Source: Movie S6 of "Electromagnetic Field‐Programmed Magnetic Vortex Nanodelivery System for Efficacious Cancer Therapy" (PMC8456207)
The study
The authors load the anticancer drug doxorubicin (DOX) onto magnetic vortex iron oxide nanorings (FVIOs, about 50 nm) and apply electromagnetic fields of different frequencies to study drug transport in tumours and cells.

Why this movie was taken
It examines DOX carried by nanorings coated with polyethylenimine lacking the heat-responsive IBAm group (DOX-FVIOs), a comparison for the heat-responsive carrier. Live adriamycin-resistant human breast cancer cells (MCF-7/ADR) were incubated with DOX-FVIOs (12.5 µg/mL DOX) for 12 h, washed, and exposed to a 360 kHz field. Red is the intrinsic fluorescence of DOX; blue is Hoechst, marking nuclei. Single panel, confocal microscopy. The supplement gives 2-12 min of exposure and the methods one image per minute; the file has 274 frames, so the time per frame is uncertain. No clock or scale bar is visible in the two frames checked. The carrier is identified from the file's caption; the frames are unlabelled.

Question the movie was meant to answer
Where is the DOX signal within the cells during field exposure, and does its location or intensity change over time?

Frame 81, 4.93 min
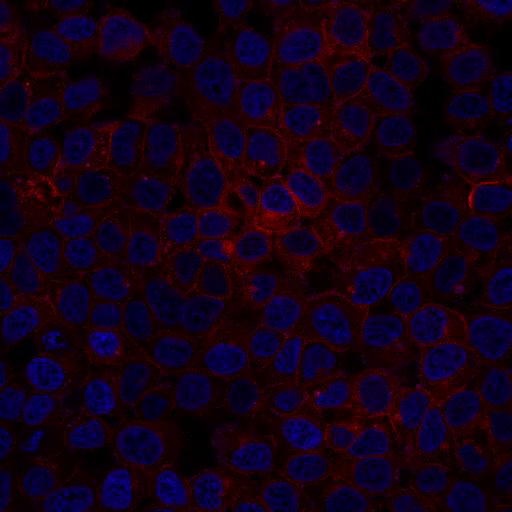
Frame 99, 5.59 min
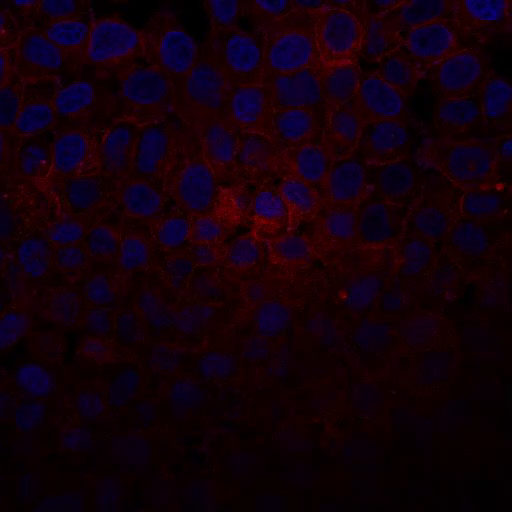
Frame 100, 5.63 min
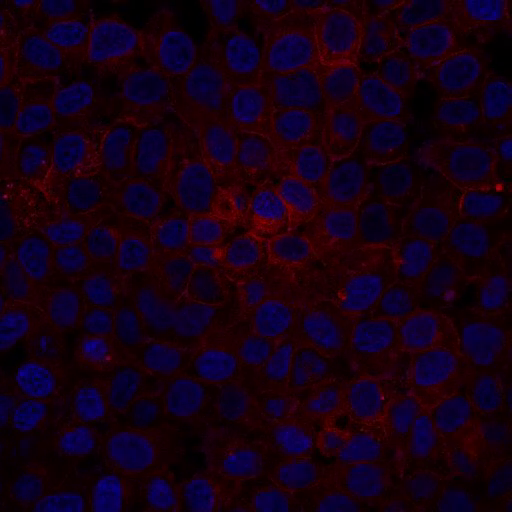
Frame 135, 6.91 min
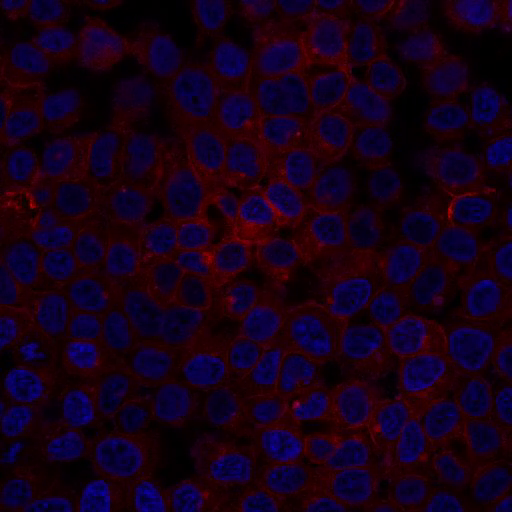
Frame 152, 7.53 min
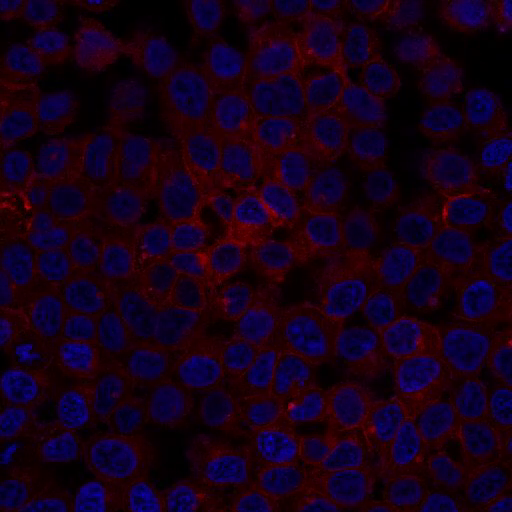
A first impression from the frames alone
The drug haze grows in the cytoplasm without preferential nuclear capture. Seen: nuclear drug rises only in proportion to the cytoplasm, staying near three-tenths of it. Established: free doxorubicin normally crosses nuclear pores and binds DNA strongly. Inference: the growing haze may not be freely diffusing drug. It could be drug still on dispersed carrier, held in unresolved vesicles or internal membranes, or fluorescence that is not doxorubicin. Quenching on DNA could hide some entry. The identity of the haze decides whether the rise counts as release.

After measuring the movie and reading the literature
Cytoplasmic drug glow grows; nuclei stay dim
In one field of drug-resistant breast cancer cells carrying doxorubicin on non-releasing magnetic nanorings, the red glow of the cytoplasm slowly brightens while nuclei stay at about three-tenths of it, which the paper reads as drug still on its carrier but which free doxorubicin could also give in this resistant line.

The needed controls are missing: no field-free cells, no free drug, no lifetime data. What the haze is therefore remains untested.

What is seen holds, in one field of one movie. From frame 81 to 273 the cytoplasm beside sharp nuclei brightens from 29 to 38 grey levels and the nuclear interior from 8.3 to 11.6, a median nuclear share of 0.29 and then 0.30 (548 and 1,778 repeated measurements). Across frames the cytoplasm rises steadily (Spearman 0.95) and the ratio shows no trend. In 7 of 7 focus-matched pairs both compartments brighten. Against strict proportionality, the ratio creeps up in all 7, to 0.32-0.34, with added nuclear red 0.40-0.76 of added cytoplasmic red. That is still no preferential capture, but slight entry is possible; so is out-of-focus light or clipping. Background rises by a few levels, Hoechst brightens late and frame 274 is a brighter, shifted image, so absolute intensity is not calibrated.

The interpretation is partly supported. That the drug is still on its carrier is the authors' own conclusion. Their Fig. S9C shows the labelled carrier as a diffuse cytoplasmic haze overlapping doxorubicin, and Fig. S10C about 8% in-tube release, levelling early. The rise itself is not described or plotted.

The argument from missing nuclear capture is weak. Free doxorubicin gives a nuclear/cytoplasmic ratio of 0.1 in MCF-7ADR, against 3.6 in the parent line (PMC1968747). A ratio near 0.3 cannot tell carrier-bound from sequestered free drug. Lifetime alone may not settle it: cytoplasmic doxorubicin looks membrane-bound even when given free (PMC7466571). Mitotic cells conflict: one tracked cell has chromosomes at 0.44-0.60 of its cytoplasm without a climb, but two in frame 274 reach 0.84-0.87.

The contrast movie shows nuclear drug can be detected, ratio 1.6. But part of its rise falls in single-frame breaks where Hoechst halves and the field moves: 0.50 to 0.80, and 1.01 to 1.50. Changed settings or an unrecorded gap would both fit. Summed nuclear red is 22-24% here and at most 49% there, against about 5% and 90% plotted, though definitions may differ.

Judgement: a real, modest, mostly reported result. Carrier- or membrane-held drug about 50%, sequestered free drug 30%, focus or acquisition 15%, other 5%. The only leftover is the unplotted rise; its cause is unknown.

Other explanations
1. Free drug kept out of nuclei by resistance-related sequestration or efflux (about 30%). For: free doxorubicin N/C 0.1 +/- 0.1 in MCF-7ADR against 3.6 in MCF-7 (PMC1968747 Table II), so 0.3 needs no carrier. Against: low in-tube release, carrier haze in S9C. 
2. Focus, plane or acquisition change as the main cause of the rise (about 15%). For: drift, focus swings, background 3rd percentile up, late Hoechst rise, step at 274. Against: 7 of 7 focus-matched pairs still rise; rise begins before Hoechst changes. 
3. Autofluorescence or another dye signal, or hidden nuclear drug (together about 5%). DNA quenching is real, but sensitive cells show N/C 3.6 despite it; Hoechst competition and untreated cells not tested. 
Separate from these: the nuclear three-tenths may be out-of-focus cytoplasm. Interior plateau excludes lateral blur only; PMC1968747 warns of this overlap.

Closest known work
PMC8456207 (source, opened): same cells and carrier; states perinuclear retention in loaded form. Left over: the unplotted cytoplasmic rise at a nearly constant ratio. 
PMC1968747 (opened, nearest independent paper): free doxorubicin N/C 0.1 in MCF-7ADR, 3.6 in MCF-7; same readout, no carrier or field, static. 
PMC1968480 (opened): nuclear doxorubicin falls more than cytoplasmic in a P-glycoprotein-rich resistant line, perinuclear Golgi-like signal in another; other cell lines, free drug. 
PMC7466571 (opened): phasor-FLIM of graphene-oxide doxorubicin; cytoplasmic drug looks membrane-bound even when given free; other carrier and cells. 
PMC5043608 (abstract only): doxorubicin and lysosomes in resistant MCF-7.

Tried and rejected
Hoechst bleed-through as main source of nuclear red: red flat across blue bins 40-180, coarse slope 0.02-0.05; fine-scale correlation remains unexplained. Lateral blur: interior plateau. Offset drift: background moves by only a few levels. Single gain change: bright quantile and Hoechst timing disagree. Movie 5 as quantitative positive control: acquisition breaks. A fixed-mask comparison across 305/306 was invalid because the field shifts 57 px; replaced by the registered one. Mitotic cells as decisive test: 3 cells, conflicting. One of 8 attempted pairs matched a frame to itself and was discarded.

